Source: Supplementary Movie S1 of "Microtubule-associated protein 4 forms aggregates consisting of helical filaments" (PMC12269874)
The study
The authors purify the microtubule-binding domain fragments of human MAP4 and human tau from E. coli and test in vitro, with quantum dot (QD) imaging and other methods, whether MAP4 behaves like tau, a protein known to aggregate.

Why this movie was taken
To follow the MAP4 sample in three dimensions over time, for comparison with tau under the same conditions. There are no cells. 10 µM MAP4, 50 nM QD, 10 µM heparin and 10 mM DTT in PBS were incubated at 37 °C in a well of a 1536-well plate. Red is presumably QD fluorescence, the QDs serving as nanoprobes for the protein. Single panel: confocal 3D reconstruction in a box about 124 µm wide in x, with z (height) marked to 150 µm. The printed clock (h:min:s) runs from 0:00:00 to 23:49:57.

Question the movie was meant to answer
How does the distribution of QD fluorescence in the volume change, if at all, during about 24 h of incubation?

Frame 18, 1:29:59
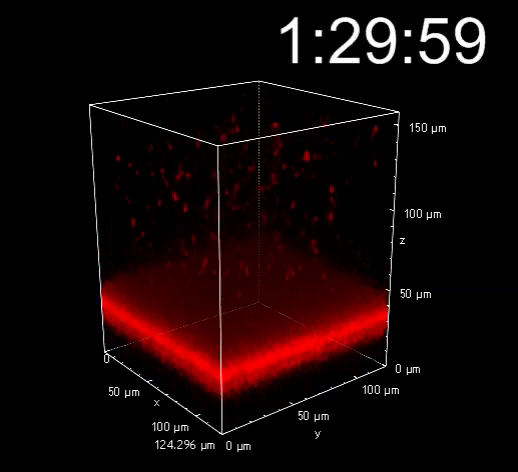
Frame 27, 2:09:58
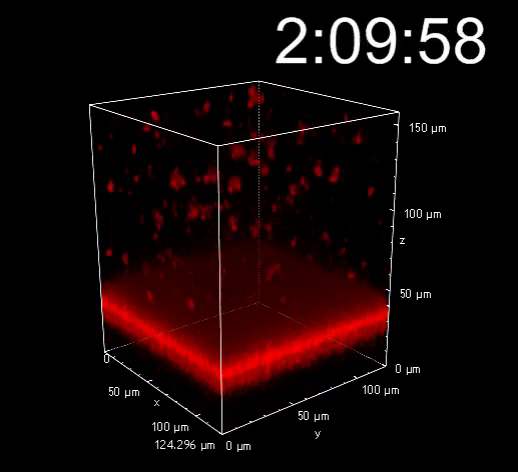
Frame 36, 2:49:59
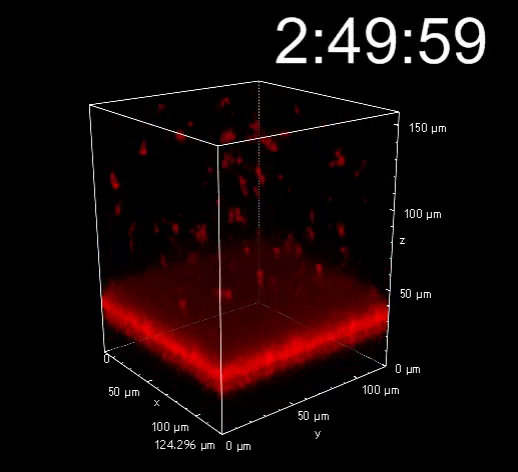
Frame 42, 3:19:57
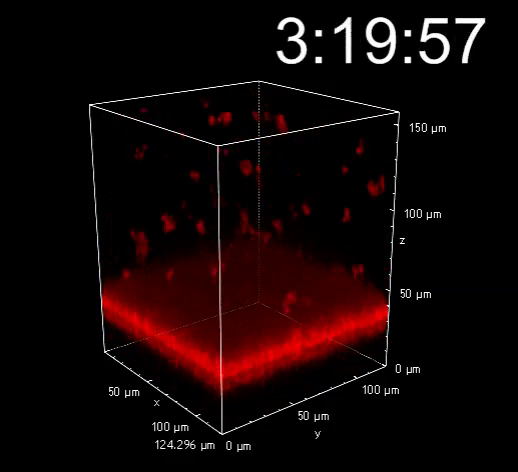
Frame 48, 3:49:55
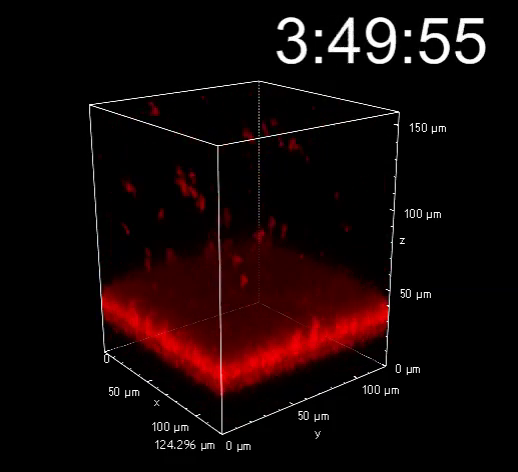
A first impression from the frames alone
Far less lands than the passing clusters should supply. Seen: dozens of clusters fill the box from about 1:30 to 4:20, with no recognisable positions from one 10 min scan to the next. The layer gains only a few patches and mounds and a brief 6-8% brightening. It is no thicker or brighter when the solution clears. Inference: if each set of clusters is replaced within about 10 min by sinking, many box-loads crossed this field in about 3 h. At roughly 5-9 µm each they should cover much of the floor. So most clusters may not be sinking through: they could be nearly buoyant and carried round by slow convection, land mainly elsewhere, fall apart, or lose QD brightness on landing. The settling story then explains the lasting pattern but not the amounts. This is the largest gap left by the simple form-grow-settle account.

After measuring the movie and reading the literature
Missing landed clusters: mostly a measuring limit
Many more protein clusters pass through the imaged box than the floor layer seems to gain, but the fading bright film already on the floor makes the true gain unmeasurable in this movie, and in the matching tau movie clusters plainly land while the same simple sum also falls short.

Two tests the claim needs cannot be run: sinking speed was not recorded, and raw intensities are not available. What follows says what one MAP4 movie and one tau movie allow.

Protein clusters form in the liquid of a small well and, in the paper's account, settle. The first reader asked why so little seems to reach the floor.

The core observation holds. From 1:30 to 4:20 dozens of clusters fill the box; by 4:50 about one is left. Across 13 adjacent scan pairs, even allowing a common shift, clusters match no better than across 55 unrelated pairs, while a known shift is recovered. The layer stays about 18-21 um wide and dims. But landing is more than a few patches: graininess along the layer faces doubles by 3:40 and is present at the end.

Tau is the decisive control. Its clusters also pass unmatched and clear at almost the same time, and its layer more than doubles. So clusters in this kind of well can land. Yet the same naive sum fails in tau: the layer gains under two box-loads although clusters pass for about 2.5 h. Scattered clusters are seen through the whole box, a dense layer mainly at its faces (inference).

MAP4 also starts differently. A bright film is on the floor at time zero, after a centrifugation step, and it loses 36% of its signal between 0:10 and 3:40. The gain depends on how that fading is extrapolated: from -1 to +41% across fits. Suspended MAP4 is 0.21-0.44 of tau's, with smaller clusters at all five thresholds. At tau's yield the expected gain, about 12-25%, lies inside that range. Adding 14-28% of tau's gain widens the layer by 0-2 um only.

With the 2 mm depth given by the same laboratory, clearing in three hours implies about 0.2 um/s, or ten minutes to cross the box (inference). Settling alone then explains the unmatched positions.

Evidence against this reading: the lowest fits leave a shortfall; the layer steps up by about 7% between 3:40 and 3:50 instead of rising gradually; clusters lean coherently in 3 of 13 MAP4 scans, hinting at lateral drift, though 4 of 13 tau scans lean too; and the paper's other MAP4 deposits look thicker and grainier. Loss of QD signal is untested.

The nearest paper is the source itself, which reports settling and blames the thin deposit on smaller grains. Verdict: the shortfall is not demonstrated; a modest one is not excluded.

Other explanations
Percentages are not exclusive.
1. Slow convection with near-buoyant clusters (10% as main cause). For: elongated clusters lean the same way in 3 of 13 MAP4 scans tested (3:40, 3:50, 4:00; n=12, 10, 16; p=0.002-0.004 uncorrected), as lateral drift during a z-stack would give. Against: 10 of 13 show no significant lean; 4 of 13 tau scans also lean at p<0.05, yet tau lands; MAP4 clusters are gone by 4:50. Velocity untested.
2. Landing mainly elsewhere (5%). Against: the paper's roughly 600 um MAP4 view at 24 h shows an even grainy deposit. It is probably another well; whole floor and walls untested.
3. Loss of QD brightness (25% as a contributor). For: the layer dims. Against: most dimming precedes landing; the tau deposit dims only 9% later. Untested directly.
4. Disintegration of clusters (below 5%). Against: no diffuse signal returns; texture persists.
5. Raw saturation of the layer (10%). Against: no clipped display pixels after about 2:20. Raw data unavailable.

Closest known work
Nearest: PMC12269874 (source, opened): settling and a thinner MAP4 deposit are stated. Left as new: only the question of a quantitative shortfall, which this movie cannot answer.
PMC7139405 (passages opened): same lab, tau, Abeta, alpha-synuclein; 5 uL, centrifuged, deposits thicken; no flux in passages read.
PMC3753230 (passages opened): 2 mm liquid depth, Abeta aggregates accumulate on the well bottom.
PMC12563518 (passages opened): deposit thickness of phosphorylated tau; no transport.
PMC11508868 (passages opened): serum amyloid A deposits thicken; no budget.
PMC6284276 (passages opened): predicted against measured deposition of silica particles; same kind of question, other material.
PMC7441408 (abstract only): convection drives fibril growth in droplets; other geometry.

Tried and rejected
- Mass balance in display units: rejected, fails in tau too.
- Thickness as a landing measure in MAP4: little change up to about 16% gain.
- A single decay fit as baseline: rejected, since excess varies from -1 to +41% with window and model; my first draft's 0-9% was too narrow.
- The 6-9% rise as proof of landing: cluster-free scans reach 5.8%.
- Tracking or common drift between scans: 13 pairs no better than 55 unrelated pairs.
- Tau height threshold: hit its ceiling, not used.
- A first version of the last tests gave no output; rerun as a check.
- Cluster volumes come from projected area, inflated by blur and overlap; only ratios are used.

